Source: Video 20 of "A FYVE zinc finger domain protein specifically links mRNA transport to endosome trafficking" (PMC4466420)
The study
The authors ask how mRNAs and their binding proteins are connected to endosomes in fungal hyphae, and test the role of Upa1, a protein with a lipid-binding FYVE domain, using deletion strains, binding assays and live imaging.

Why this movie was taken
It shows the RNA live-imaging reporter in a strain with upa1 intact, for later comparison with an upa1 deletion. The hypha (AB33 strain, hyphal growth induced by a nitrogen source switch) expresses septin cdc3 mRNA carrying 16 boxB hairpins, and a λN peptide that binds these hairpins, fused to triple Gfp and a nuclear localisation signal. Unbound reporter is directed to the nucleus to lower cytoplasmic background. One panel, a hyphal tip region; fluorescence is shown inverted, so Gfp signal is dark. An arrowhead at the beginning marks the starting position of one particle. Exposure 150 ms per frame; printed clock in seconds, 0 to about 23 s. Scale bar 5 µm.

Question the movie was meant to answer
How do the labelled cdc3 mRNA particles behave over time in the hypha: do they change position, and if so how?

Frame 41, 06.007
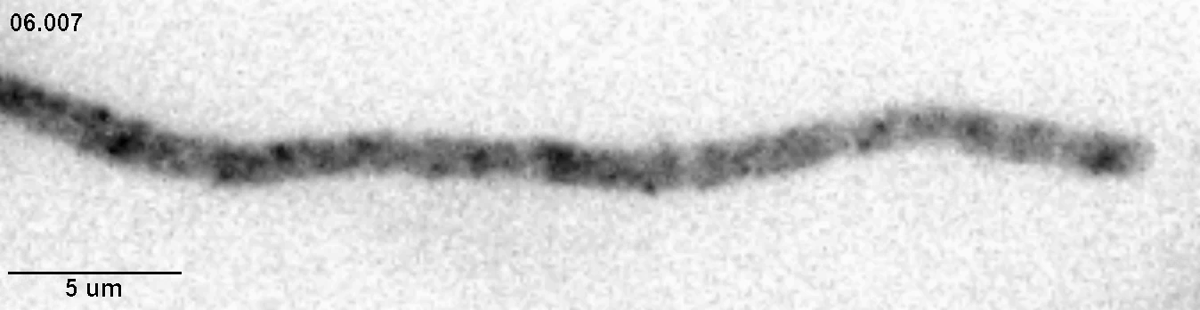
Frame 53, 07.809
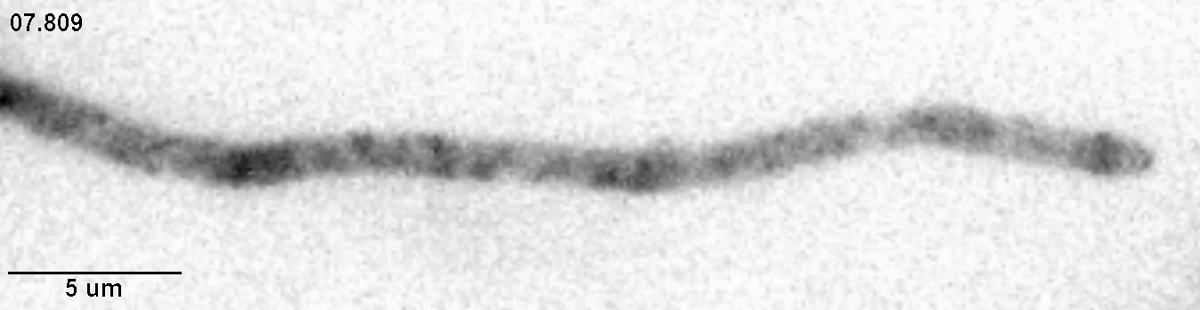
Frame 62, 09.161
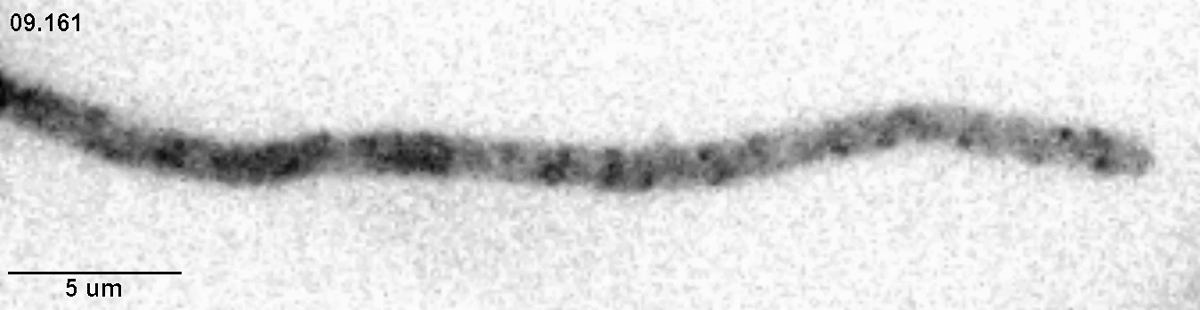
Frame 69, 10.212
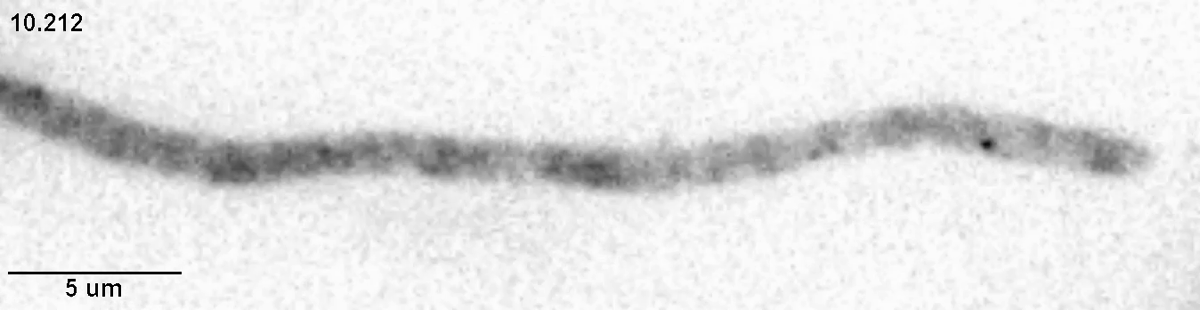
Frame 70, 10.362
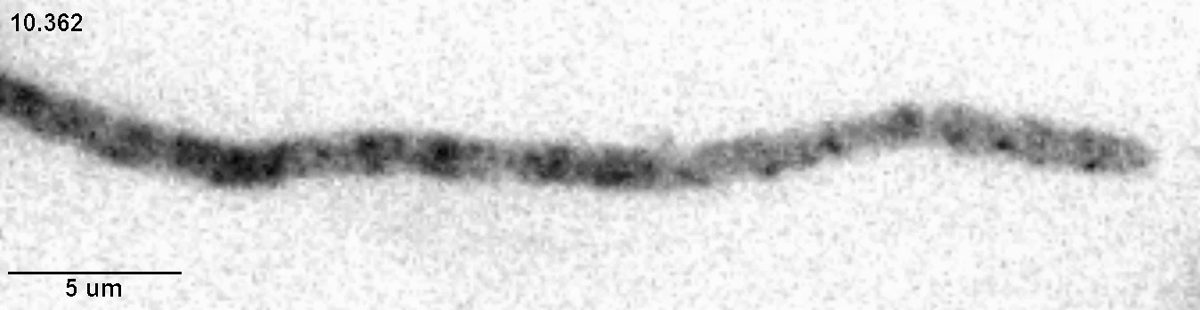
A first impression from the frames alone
Both returning cdc3 mRNA particles slow at the same place, while inbound runs cross it at full speed. Seen: the first returning particle moves only from about 5.4 to 6.3 µm behind the apex between frames 31 and 36 (0.75 s). The second moves only from about 5.2 to 6.0 µm between frames 97 and 101 (0.6 s). Both run at roughly 1.2-1.3 µm/s, about half the usual pace, ten seconds apart. The first inbound particle crosses this zone between frames 1 and 5 at more than 3 µm/s, and the second inbound run is also fast there. The notes record each slowing separately and do not connect them. Inference: a fixed local feature, such as a microtubule end or overlap, track curvature or an organelle, may hinder rearward carriers selectively. A carrier leaving one microtubule's minus-end region may have to find the next track. This rests on two returns and may be coincidence.

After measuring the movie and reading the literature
Two returning mRNA runs slow at one spot
In one fungal hypha, a glowing mRNA particle leaving the tip slowed to about half speed near the same spot on two of two return runs, while two of two inward runs did not, but such brief slowings are common in both directions and the match may be chance.

Two tests the obstacle reading needs cannot be run: microtubules and motors are not labelled, and this hypha offers only two bright returns. Two tests that could be run in other hyphae did not support it.

The movie follows cdc3 mRNA near the tip of a hypha. A bright particle runs to the tip and returns, and about ten seconds later a second in-and-out trip follows. The first reader's observation is correct: 2 of 2 returns slow at the bend and 0 of 2 inbound runs do. After straightening the hypha and tracking, the first return, averaging 2.0 µm/s, nearly halts in frames 32-34, and the second, averaging 2.1 µm/s, drops to 1.2 µm/s in frames 98-101, at 5.4 and 5.3 µm from the apex. Across the surrounding 0.8 µm the returns move at 1.2-1.3 µm/s and the inbound runs at about 3.5 µm/s. Drift is negligible and each dip exceeds localisation error.

The fixed, direction-selective obstacle is not supported. The delay is about a third of a second. The first return has another equally deep dip at -2.7 µm, which the second lacks, and the whole speed profiles match only at p = 0.06. All four runs may be one carrier, since the first return fades near -10 µm and the second inbound run emerges there about a second later. In three hyphae with other labels, 72-96% of followed 9 µm runs contained a comparable slow stretch, in both directions, and the slowest points of retrograde pairs coincided within 0.2 µm in 25 of 614 pairs (4%), near chance; anterograde pairs coincided in 40 of 471. Crossing tracks may inflate the dip rate. Slow places did not convincingly recur between movie halves, apart from a weak hint in Video 14, while synthetic sites were recovered. These movies cannot refute a site in this hypha.

Selectivity also needs more passages: at worm-axon microtubule ends about 73% of vesicles pass in either direction, so two smooth inbound passages would occur half the time at an unselective site.

The paper plots this movie's kymograph in Figure 7-figure supplement 1A, where both kinks are visible but unmarked; the text passages do not discuss them. Pausing at microtubule ends is known in neurons, and hopping between microtubules is modelled for U. maydis endosomes.

Seen: two slowings at one place. Untested: their cause. Ordinary speed fluctuation with chance coincidence is the best bet. Many tracked particles with labelled microtubules in one hypha would settle it.

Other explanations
1. Fixed local feature at about -5.4 µm (microtubule end or overlap, bend, organelle), acting in either direction with incomplete probability: about 20%. For: shared place and inner lateral side (+0.25 to +0.40 µm). Against: no bright static GFP object stands out (an unlabelled one is not excluded); pair coincidence elsewhere is near chance.
2. Fixed feature hindering rearward carriers selectively (first reader): about 8%. For: 2 of 2 against 0 of 2, and inbound run 2 uses the same side (+0.34 to +0.38) at full speed. Against: no rearward excess of coincidence elsewhere; if pass-through were 73% per passage, as at worm-axon microtubule ends, two unhindered inbound passages would occur about 53% of the time at an unselective site.
3. Geometry (projection, motion around the hypha) or other: about 7%. Inner-track correction is only a few percent (inference); same-side inbound runs show no dip.
Caution on independence, compatible with all: inbound and return runs join at the tip; return 1 fades near -10 at frame 46 and inbound 2 appears at -9.9 at frame 54, so all four runs may be one carrier. The gap prevents proof.

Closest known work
Nearest: PMC7873188 (passages opened). Synaptic vesicle precursors in C. elegans axons pause at microtubule ends located from kymographs; about 73% traverse in both directions, pause times differ by direction. Same: position-fixed slowing of bidirectional cargo. Differs: many vesicles, ends located, neurons, full pauses.
PMC4148197 (passages opened): endosomes usually pause before dynein rebinding and then return; same system, but a turning event, not a slow site within a return.
PMC5476193 (passages opened): unipolar microtubules at both U. maydis poles and endosomes hopping between microtubules in models; no position-resolved slowing in the passages read.
PMC8633829 (abstract only): microtubule plus-end arrangement and cargo capture.
Left as new: only the unremarked coincidence of two kinks in one hypha.

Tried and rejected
Drift, repeated frames and wrong linking (rejected). An apparent shared second dip near -3 µm in return 2 was a tracking jump to a neighbouring spot in frames 93-94 and vanished after correction. Bright static object at the slow site: none stands out. Reproducible slow sites in three movies: not supported. Base rate and pairwise coincidence of dips: common, near chance for retrograde runs. Not possible here: microtubule or motor co-imaging, or more runs in this hypha.

